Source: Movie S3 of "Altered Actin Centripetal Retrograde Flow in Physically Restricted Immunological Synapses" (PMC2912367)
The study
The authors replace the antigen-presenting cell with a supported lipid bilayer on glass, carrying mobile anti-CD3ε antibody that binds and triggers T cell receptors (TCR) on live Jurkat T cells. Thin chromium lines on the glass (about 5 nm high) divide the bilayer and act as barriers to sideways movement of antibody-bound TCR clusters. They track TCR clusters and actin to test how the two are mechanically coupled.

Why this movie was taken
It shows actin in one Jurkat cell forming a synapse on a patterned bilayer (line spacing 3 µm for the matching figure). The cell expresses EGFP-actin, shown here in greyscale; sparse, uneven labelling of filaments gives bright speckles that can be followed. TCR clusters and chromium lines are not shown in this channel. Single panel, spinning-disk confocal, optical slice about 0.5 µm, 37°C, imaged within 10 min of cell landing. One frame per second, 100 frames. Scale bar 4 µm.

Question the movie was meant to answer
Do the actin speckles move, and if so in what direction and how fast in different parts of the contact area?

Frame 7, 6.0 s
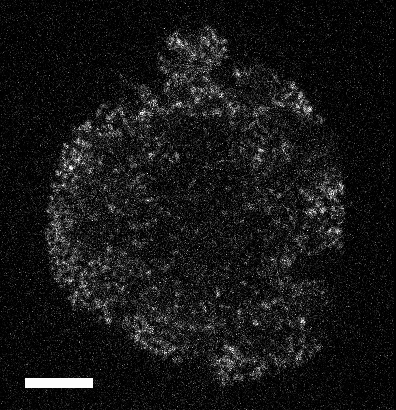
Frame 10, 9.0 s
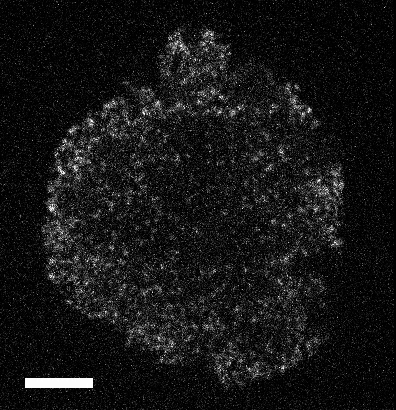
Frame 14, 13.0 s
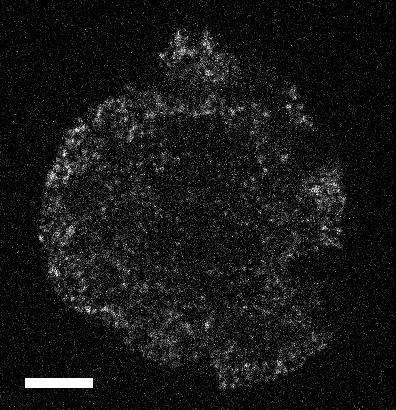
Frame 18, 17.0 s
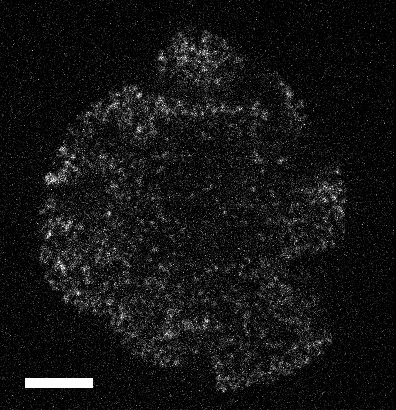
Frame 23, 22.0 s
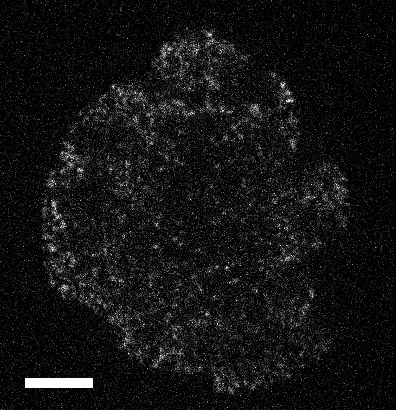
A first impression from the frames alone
Actin slows at a stationary straight row and partly recovers on its inner side. Seen: the row stays on nearly one line to the end while the lobe beyond it widens, merges with its neighbour, re-forms and shrinks. Earlier tracking gave about 0.07 µm/s outside, 0.01 on the row and 0.03 just inside. A plain centre-directed decline would not give a minimum followed by recovery. Inference: actin flow is locally retarded, perhaps by friction against TCR clusters held at a barrier, and the network slips past or re-forms inside it. This would be a dissipative coupling rather than a rigid link. An anchored arc or local turnover on the row could look similar.

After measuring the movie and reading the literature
Actin slows where receptor clusters are trapped
In one T cell spreading on a patterned membrane, inward-flowing actin is slowest in narrow straight bands at positions matching trapped receptor clusters and moves faster again further in along 8 of 12 stretches measured, which is what the source paper itself reports.

A T cell spreading on a stimulating membrane assembles actin at its edge and draws it towards the centre. In this one cell a straight bright band of actin stays at the base of the upper lobe while the lobe changes shape. The band and its speed profile are confirmed. The ridge drifts outward by only 0.2-0.5 µm in 100 s. Kymographs show sloping streaks outside it, flat traces on it and shallower streaks inside. Speed falls from 87 nm/s near the edge to about 55 just outside, 8 on the band, and 27-35 just inside. Tracking gives the same minimum with a weaker recovery.

Counted in segments, the named row shows drop and recovery in 4 of 4. Across three rows the drop appears in 12 of 12 and the full pattern in 8 of 12, against 0 of 16 at control heights and 0 of 3 beyond the clusters at the named row's height. Four row segments therefore lack a clear recovery. These segments come from one cell and are not independent.

The actin rows lie within a few pixels of three receptor rows in the Fig 4A inset, if that inset covers the movie field. This argues against a free contractile arc, and Fig S2 argues against the bare metal. The movie itself carries no receptor or myosin signal, so the cause is inferred.

One step in the first reader's argument fails. A simulated stationary row over smoothly declining, unslowed flow also yields a minimum and an apparent recovery. Filtering out slow signals separates the two only in part: a 25-frame window favours true slowing, a 15-frame window fits the unslowed rival, and a 9-frame window, not calibrated, shows no dip up to the row. Speckles could not be followed across the row, nor across control heights. Friction at trapped receptors with a retained actin layer remains the best reading. A later paper, citing Smoligovets 2013, describes such buildup as pre-existing filaments.

None of this is new. The source paper states slowing and recovery in its abstract, measures 79, 38 and 71 nm/s outside, on and inside trapped clusters in Fig 6, compares stretches of one line with and without clusters in Fig 5, and maps slow bands in this very cell in Fig 4B. Fig 7 draws the same frictional model, and the Discussion mentions retained lower layers under moving actin. What is left is a caution that averaged speeds may overstate how much the moving network slows. Neither other movie could test it.

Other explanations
1. Two layers, about 30%: a stationary actin layer (retained filaments or local nucleation) among bulk flow that is hardly slowed, mixed by averaging. For: simulated static row on smoothly declining flow alone gives a false minimum (52, 12, 39 nm/s) with apparent recovery, so minimum plus recovery does not by itself show retardation; 15- and 9-frame filters agree. Against: 25-frame filter. The paper's Discussion allows retained lower layers under moving flow. Single-molecule or layered imaging is the missing test and cannot be run here.
2. Metal line topography or optics, about 5%. Lines dim actin, but bare lines leave flow similar in Fig S2C; line height y63 gives 0 of 4.
3. Actomyosin arc or a zone at fixed distance from the edge, about 5%. Against: rows at three heights match receptor rows and one is straight while the edge moves. No myosin channel and no unpatterned movie, so not excluded.
4. Smooth centre-directed decline alone: not sufficient; no dip in simulation without a row and 0 of 16 control segments show dip plus recovery.

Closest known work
PMC2912367 (source; opened): same observation, same cell in Fig 4, same interpretation. Left as new: only segment counts and the averaging caution.
PMC4355629 (passages opened): says actin buildup over TCR immobilised at chrome barriers was reported in Yu 2010 and Smoligovets 2012, and that Smoligovets 2013 found accumulation of pre-existing filaments; its own WASP foci were not detected in Jurkat. Smoligovets papers not found in the search, not opened.
PMC6154019 (passages opened): actin patches on immobilised anti-CD3 dots; no local flow measurement in passages read.
PMC12993941 (passages opened): immobile ICAM1 disrupts flow over the whole synapse; other ligand and scale.
PMC5778112 (abstract only): integrins slow actin flow globally.

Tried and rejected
Subtracting the whole-movie mean: profile unchanged, but does not remove a static row with turnover. High-pass windows of 5 and 9 frames: inflated or erratic speeds, and the 9-frame result shows no dip up to the row. Row-crossing count: zero at the row and at five control heights, so uninformative. Lag-6 curves: no second moving peak. S1 speeds across lines: too coarse. The y262 row as a clean repeat: only 2 of 4 segments recover, one of them with an on-row value of -29 nm/s.

